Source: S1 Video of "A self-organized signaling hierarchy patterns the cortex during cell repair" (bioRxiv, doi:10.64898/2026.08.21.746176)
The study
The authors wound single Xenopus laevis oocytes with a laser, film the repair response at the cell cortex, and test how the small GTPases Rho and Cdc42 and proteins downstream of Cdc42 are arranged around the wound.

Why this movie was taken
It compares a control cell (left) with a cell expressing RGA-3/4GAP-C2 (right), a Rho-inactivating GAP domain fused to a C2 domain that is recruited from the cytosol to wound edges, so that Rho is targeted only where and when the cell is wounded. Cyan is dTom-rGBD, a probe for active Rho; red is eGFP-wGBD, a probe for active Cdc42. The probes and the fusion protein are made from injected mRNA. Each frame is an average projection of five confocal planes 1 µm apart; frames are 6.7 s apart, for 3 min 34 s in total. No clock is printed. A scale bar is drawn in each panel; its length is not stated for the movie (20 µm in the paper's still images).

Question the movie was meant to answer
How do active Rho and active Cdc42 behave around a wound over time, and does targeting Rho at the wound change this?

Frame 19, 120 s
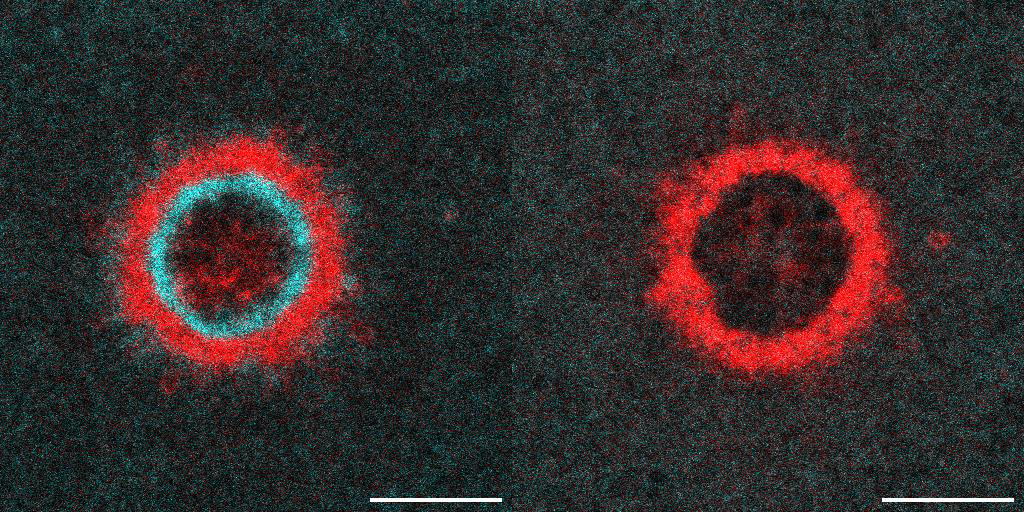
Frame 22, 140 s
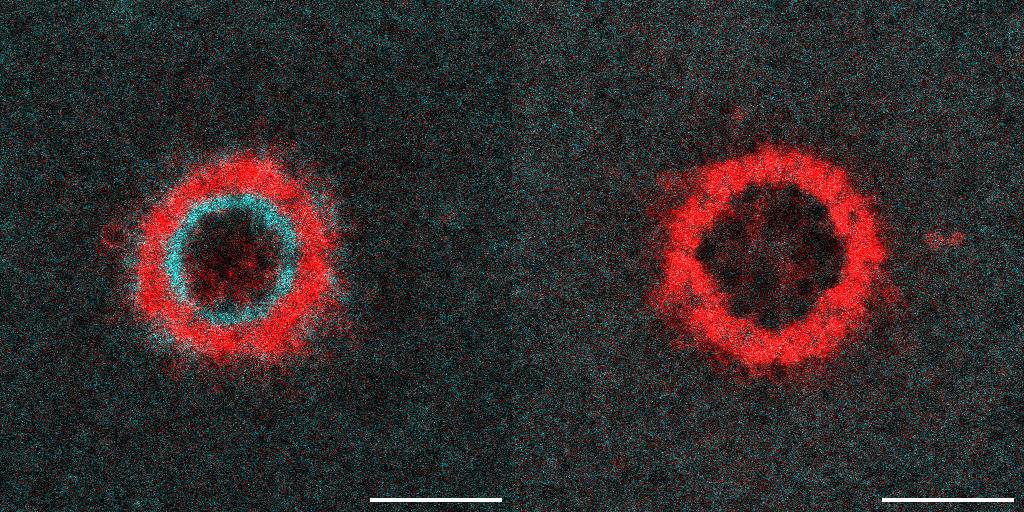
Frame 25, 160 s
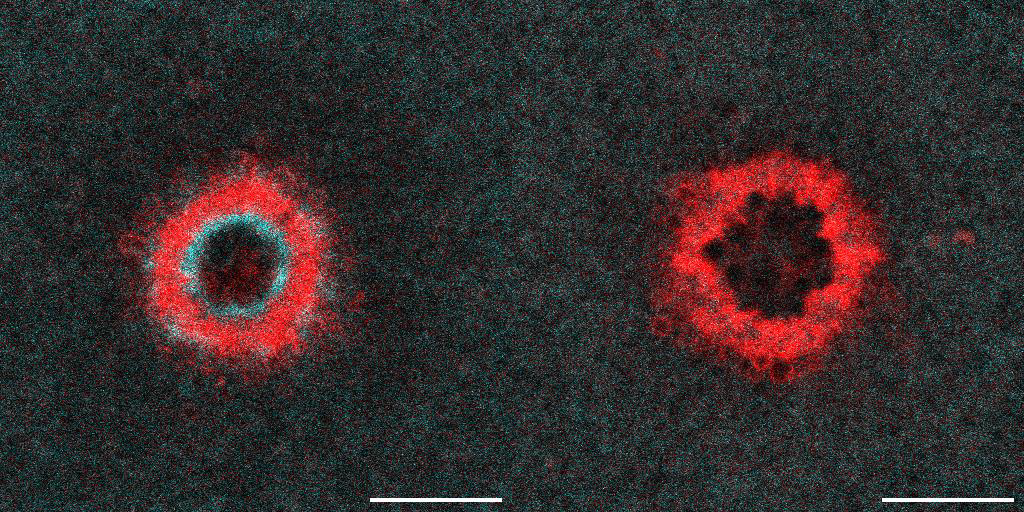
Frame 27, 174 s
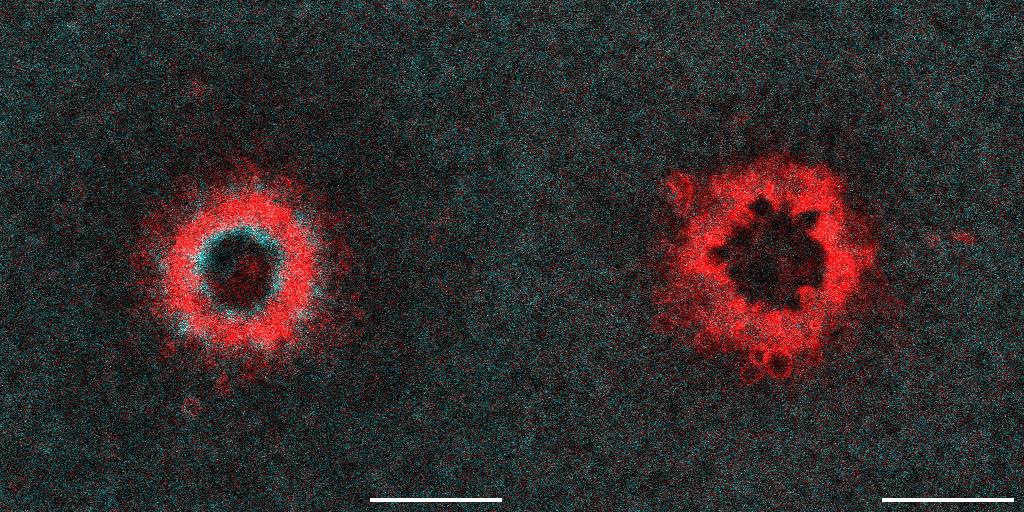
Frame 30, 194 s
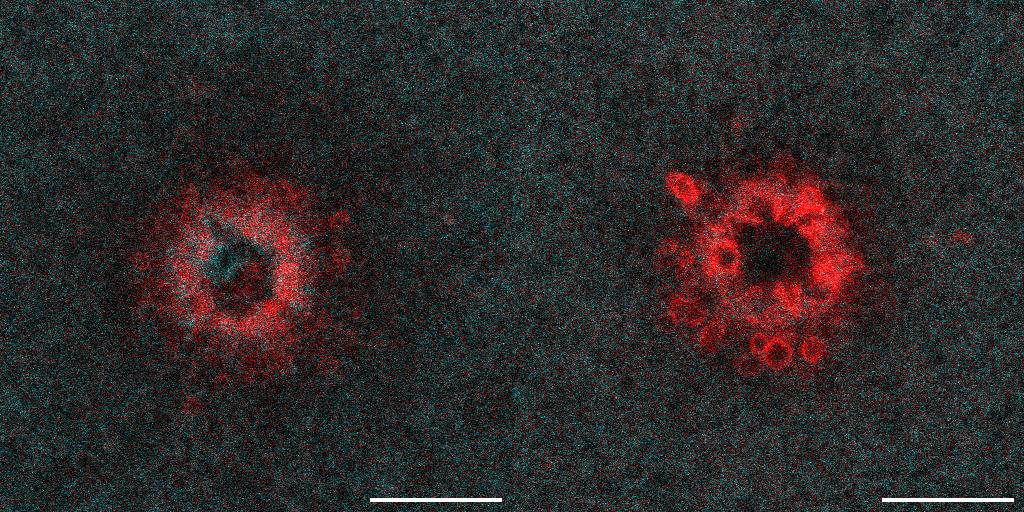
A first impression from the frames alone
The Cdc42 zone starts inward late and then travels with little cortical inflow. Seen: the inner edge is almost still until about 107-114 s, then advances through 214 s, while bodies outside the zone hardly move. In the control the rings and outside bodies move inward together from 60-80 s. Inference: Cdc42 can advance by activation at its front and loss at its rear, or by actin assembly into the interior, without strong pulling. The late start suggests it waits for something, such as enough actin, maturation of the patch or loss of the central material, which fades over the same period. The timing match is only a correlation.

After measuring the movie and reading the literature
Rho-blocked wound closes late; some controls do too
In one frog egg cell with Rho switched off at the wound, the ring of active Cdc42 starts closing about half a minute later than in its paired control, as the authors already report on average, but two of five control cells here also start late or slowly, and nearby cell material still moves inward in places.

First, what could not be tested: there is one GAP-C2 movie, with no actin or membrane mark and no inhibitor, so neither the cause of the delay nor true cortical flow can be shown here.

An oocyte wound is closed by a contractile cortex flowing inward and by zones of active Rho and Cdc42 that travel with it. With Rho suppressed, does the Cdc42 zone start late and then travel with little flow?

In this cell the late start is real: the inner edge holds at 83-87 px from 67 to 107 s, with fitted onset 112 s (108-122), then moves at 0.085 µm/s; the paired control starts at 78 s (62-88) and moves at 0.113. But a late start is not special to Rho loss. Control S6 stays at 21.0-20.6 µm from 58 to 96 s, and S3 moves only 1 µm between 70 and 109 s; S5 and S7 start earlier. So 2 of 5 controls start late or slowly, and the link to Rho rests on the paper's group means (n=13 against 12).

The second half is partly right. In the control, 4 of 4 bodies move in with the edges at 0.109-0.127 µm/s. In the GAP-C2 cell, 2 of 2 far bodies hardly move (0.006-0.022), and the zone leaves them behind. Yet 3 of 3 reliably tracked near-rim bodies, from two independent places, move at 0.045-0.076 µm/s while the outer edge moves at 0.083. Three other objects tracked poorly and are not counted. All slow bodies are far ones and all faster ones near, so a flow that fades with distance is not excluded. 'Little inflow' holds far from the zone and fails near it.

Two suggested triggers are weak: the control starts with its centre still bright and its zone still brightening.

The main result is already in the paper: slow early and faster later in Fig 2J, mixed single traces in S2G, stalling in Methods, crawling-like ingression in the S1 legend. Figs 5 and 7 show GAP-C2 cells at single times without speed or flow. Closing by front activation and rear loss is the group's published treadmill, cited in the Discussion and described in the review PMC9497110; I could not open the original.

My reading, an inference at about 55%: Rho loss weakens early flow, and the zone then renews itself forward while some inflow persists near the rim. Only that body comparison is new, and it is one cell. Marking actin or membrane in several GAP-C2 cells, and comparing flow with zone speed at matched distances, would decide it.

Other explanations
1. Cell-to-cell variation explains this cell's complete stall. For: S6 and S3 controls, and the S2G trace. Against: group mean slowed. The controls differ in probes and wound size. About 40%.
2. Residual pulling (Rho left over or Rho-free network contraction) does much of the late closing. For: near-rim bodies; area flux of two of them in the last frames 6.2-6.6 µm²/s against outer edge 6.6 and inner edge 2.6, top-left 5.0. Against: far bodies 1.3-2.6. About 40%, compatible with the best explanation.
3. Loss of central material gates the start. GAP-C2 centre falls 67 to 28 to 8 (67, 107, 147 s), but the control moves with its centre at 56-60. About 8%.
4. Zone maturation gates the start. GAP-C2 intensity levels off at 107 s as motion begins; the control starts while still rising. About 15%.
5. Drift, focus, saturation. Far bodies nearly fixed while others move in different directions; shifting the assumed centre by 6 px hardly changes speeds; saturation at most about 1%. Vertical motion is not excluded. About 3%.
These are not exclusive, so they do not sum to 100%.

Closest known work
Nearest opened: the source preprint 10.64898/2026.08.21.746176 (same slow start and crawling-like closure, with statistics). Nearest opened independent paper: PMC9497110, review, describing Burkel et al. 2012: oocyte rings close more slowly with a myosin inhibitor, by treadmilling, with more GTPase activity in front and less behind. That is the finding's main inference; it differs in using Y27632 rather than wound-targeted Rho inactivation. Burkel 2012 and Mandato & Bement 2001 were not opened (37 failed), so their flow measurements are unchecked. PMC6636100: abstract only, HeLa cells. Left as new: only the comparison of body and zone speed in one GAP-C2 cell.

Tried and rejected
My earlier claims narrowed after a check: that inflow differs by side (confounded with distance); that the front pocket moves at about 70% of edge speed (0.047-0.086, template-dependent); that a lower-right ring moves in (track failed: -0.013 to -0.003). First edge detector caught central material before about 80 s; replaced, and velocity comparisons in checks that use those early frames dropped. First S3 and S7 positions sat at the search limit; redone with a wider range. Late sector-wise outer edges were noisy (for example -0.002 at the bottom, 0.152 at low left, f24-30) because bodies and fading zone confuse the edge, so they are not used. Faint cyan at the GAP-C2 ring is too weak to tell residual Rho from bleed-through. Most literature searches returned unrelated work.

